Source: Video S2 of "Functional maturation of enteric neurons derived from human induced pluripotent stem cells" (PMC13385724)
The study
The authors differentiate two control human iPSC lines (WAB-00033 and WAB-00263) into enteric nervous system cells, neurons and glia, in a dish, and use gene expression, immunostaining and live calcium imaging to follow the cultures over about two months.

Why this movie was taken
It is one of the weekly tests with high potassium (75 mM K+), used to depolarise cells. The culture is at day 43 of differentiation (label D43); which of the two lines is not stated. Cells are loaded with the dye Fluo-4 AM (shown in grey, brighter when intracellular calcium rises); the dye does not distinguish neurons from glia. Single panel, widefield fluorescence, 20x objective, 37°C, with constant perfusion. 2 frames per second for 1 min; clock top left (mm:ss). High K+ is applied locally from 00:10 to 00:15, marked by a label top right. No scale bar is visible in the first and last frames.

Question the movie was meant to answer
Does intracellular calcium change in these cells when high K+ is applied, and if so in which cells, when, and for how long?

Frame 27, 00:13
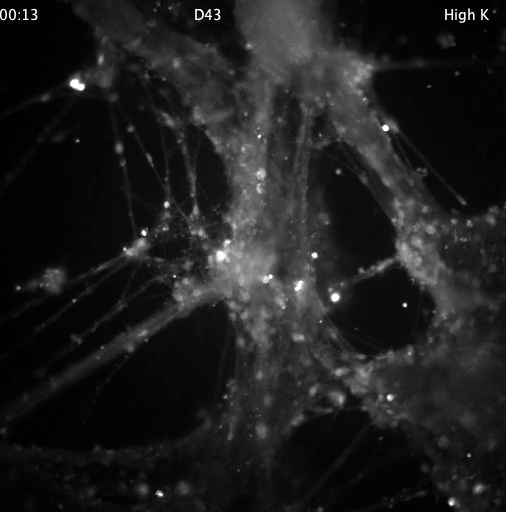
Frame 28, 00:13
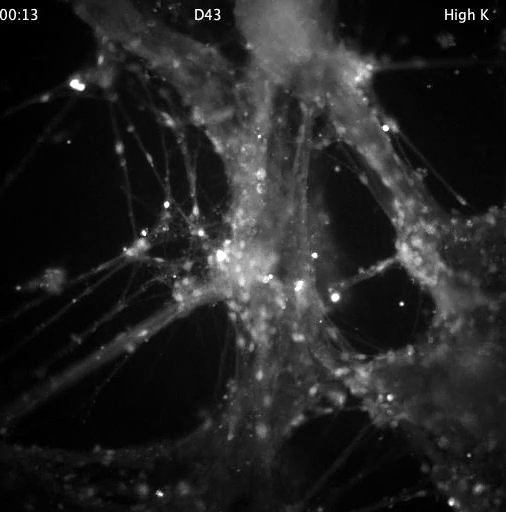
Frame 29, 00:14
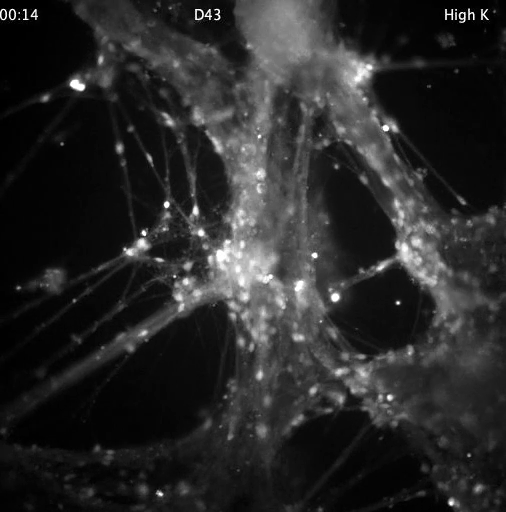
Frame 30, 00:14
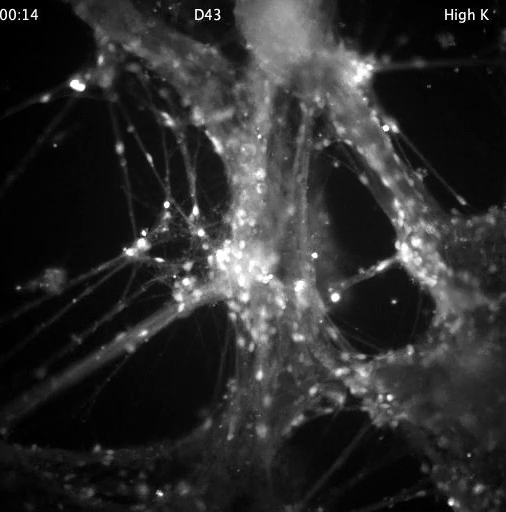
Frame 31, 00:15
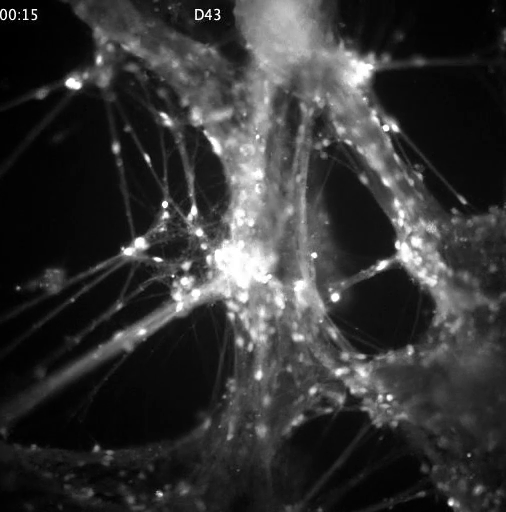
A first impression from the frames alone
Two cells that stay flat through high K+ each make a slow calcium rise long afterwards. Seen: the cluster does not gain Fluo-4 signal while nearly all other tissue rises. One cell then rises from about 00:28, peaks near 00:33 at nearly twice its earlier level and is back by about 00:42. A different cell climbs from about 00:56 and is still rising at the last frame. Outlines stay fixed and neighbours do not follow. The complete event is nearly symmetrical and about 6.5 s wide at half height, unlike the fast rise and exponential-type decay of the K+ responders. Known: in mixed enteric cultures glia can follow neurons with delayed, rounded, ATP-dependent transients. Inference: these may be glia or progenitors using store release, which would make the delayed pair a non-neuronal response hidden in a test read mainly for depolarisation. Spontaneous activity, or K+ missing the cluster, is equally open, since only about 10 s were recorded before the stimulus.

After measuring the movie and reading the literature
Late calcium rises are probably spontaneous activity
Two cells in a small clump really do brighten one after the other, 18 s and more than 40 s after a potassium pulse, but one cell in the same field and one in a sister movie made slow rises before the drug was given, so the potassium is probably, though not provably, not the cause.

When a culture of human enteric neurons is flushed with high potassium, most cells light up within seconds. A small clump beside the left-hand neurites does not visibly respond. Later one of its cells brightens and fades, and near the end another starts to brighten. Is this a hidden, delayed, non-neuronal answer to potassium? The tests that would decide (long baseline, vehicle switch, purinergic block, staining) cannot be run on these files, so what follows on cause is inference.

The two events are real. Cell 1 rises 71% above a baseline whose noise is about 1%, peaks at 33 s and is 6.5 s wide; cell 2 is 84% up and climbing at the last frame. Signals are compact, in different cells, while the rest of the clump and the background do not follow and nothing moves. Decay takes twice as long as rise, so the shape is less symmetrical than first stated. Potassium very probably reached the clump: neurites touching it responded and a particle on its edge was swept away. The lack of a prompt response holds only up to movement steps at valve switching.

The link to potassium is weak. Two fixed cells, in two of four stimulated movies, start slow rises before the stimulus. One is in this field, 7-8 s before potassium. The other is in a rounded clump in the ATP movie, starting 2.5 s before the label, with width 6.5 s, half-rise 2.2 s and half-decay 4.3 s against 6.5, 2.1 and 4.4 s for cell 1; another cell there fires about 40 s later. One cell in the unstimulated D57 movie has two rounded events about 9.5 s wide, though most events there are faster.

Some measurements go the other way. The early event in this field has a plateau, and that cell's rounded event peaks only 2.5 s after cell 1. Four of eight late candidates here begin at about 28-36 s, two of them unverified as cells. Dishes may also have seen earlier agonists. A delayed response, with precedent in mouse glia, therefore keeps 20-25%; it fits cell 2 poorly.

The paper says a few cells are spontaneously active at every stage and plots slow, scattered D43 events in Figure S5B; Figure 2 shows only prompt responders. Asynchronous single-cell events are also known in mouse enteric neural crest. Cell identity is unknown.

Conclusion: ordinary spontaneous activity, about 70% likely. A 10 s baseline is too short to attribute late events to a stimulus.

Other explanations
A. Delayed neuron-to-glia (ATP/P2Y) response to K+: about 20-25%. For: published glial responses after 75 mM K+ are delayed and close to Gaussian, and cultured enteric glia without neurons do not respond directly to K+; one mouse pathway has a 20.5 s latency, near cell 1's delay; 4 of 8 late candidates in S2 begin at about 28-36 s. Against: the same waveform starts before the stimulus in 1 S4 cell and without any drug in 1 S5 cell; cell 2 starts about 40 s after wash-off; only 1 cell of the clump follows at the expected latency. Not tested: P2Y block.
B. Glia or progenitors firing spontaneously: a sub-case of the best explanation. Cannot be decided; the authors could not stain the imaged fields.
C. K+ missed the clump: about 10% as the reason for the missing prompt response; touching neurites respond and debris on the clump is swept off. It would not explain the late rises.
D. Flow or mechanical disturbance from valve switching: about 5%. The field shifts at frames 21 and 31, but the S4 and early S2 events precede the labelled switch.
E. Focus drift, debris or dye leakage: under 2%.

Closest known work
Nearest: PMC13385724 (source, opened): infrequent spontaneous D43 transients, Fig S5. Same phenomenon, age and system; what is left as new is only that two such cells sit in one clump inside a K+ recording.
PMC3801083 (opened): enteric neuron-glia cultures given 75 mM K+ for 5 s; neurons prompt, glia delayed and close to Gaussian. Same stimulus and rounded shape; differs: mouse, glia around responding neurons.
PMC5403822 (opened): delayed glial responses, latency 20.5 s, after electrical trains with VPAC2 blocked. Same latency as cell 1; differs: mouse submucosal plexus, blocker required.
PMC12876838 (opened): mouse enteric neural crest cells, spontaneous, mostly asynchronous, non-propagating single-cell Ca2+ events. Same pattern; differs: embryonic gut, GCaMP.
PMC11363105 (opened): spontaneous TTX-resistant activity in embryonic mouse enteric nervous system; no K+ clump case in the passages read.

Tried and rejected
Drift or focus as cause: rejected by local registration and flat neighbours. Rate before versus after K+: not usable. The scan gave 29 pre-K+ and 8 late candidates in S2, but many pre-K+ ones are floating particles and at least two late ones look like a drifting blob (x179,y430) and mobile debris (x135,y497); windows also differ in length. So neither a higher nor a lower rate after K+ is shown. Shape as a glial signature: rejected, since 1 S4 cell before ATP and 1 S5 cell without drug have rounded events. The scan does recover both clump cells and the S4 clump events, so it can see such cases. S5 width counts (39 of 549 events 5-12 s wide) include merged bursts; typical S5 events are much faster (median 1.6 s), so slow events are the minority there.

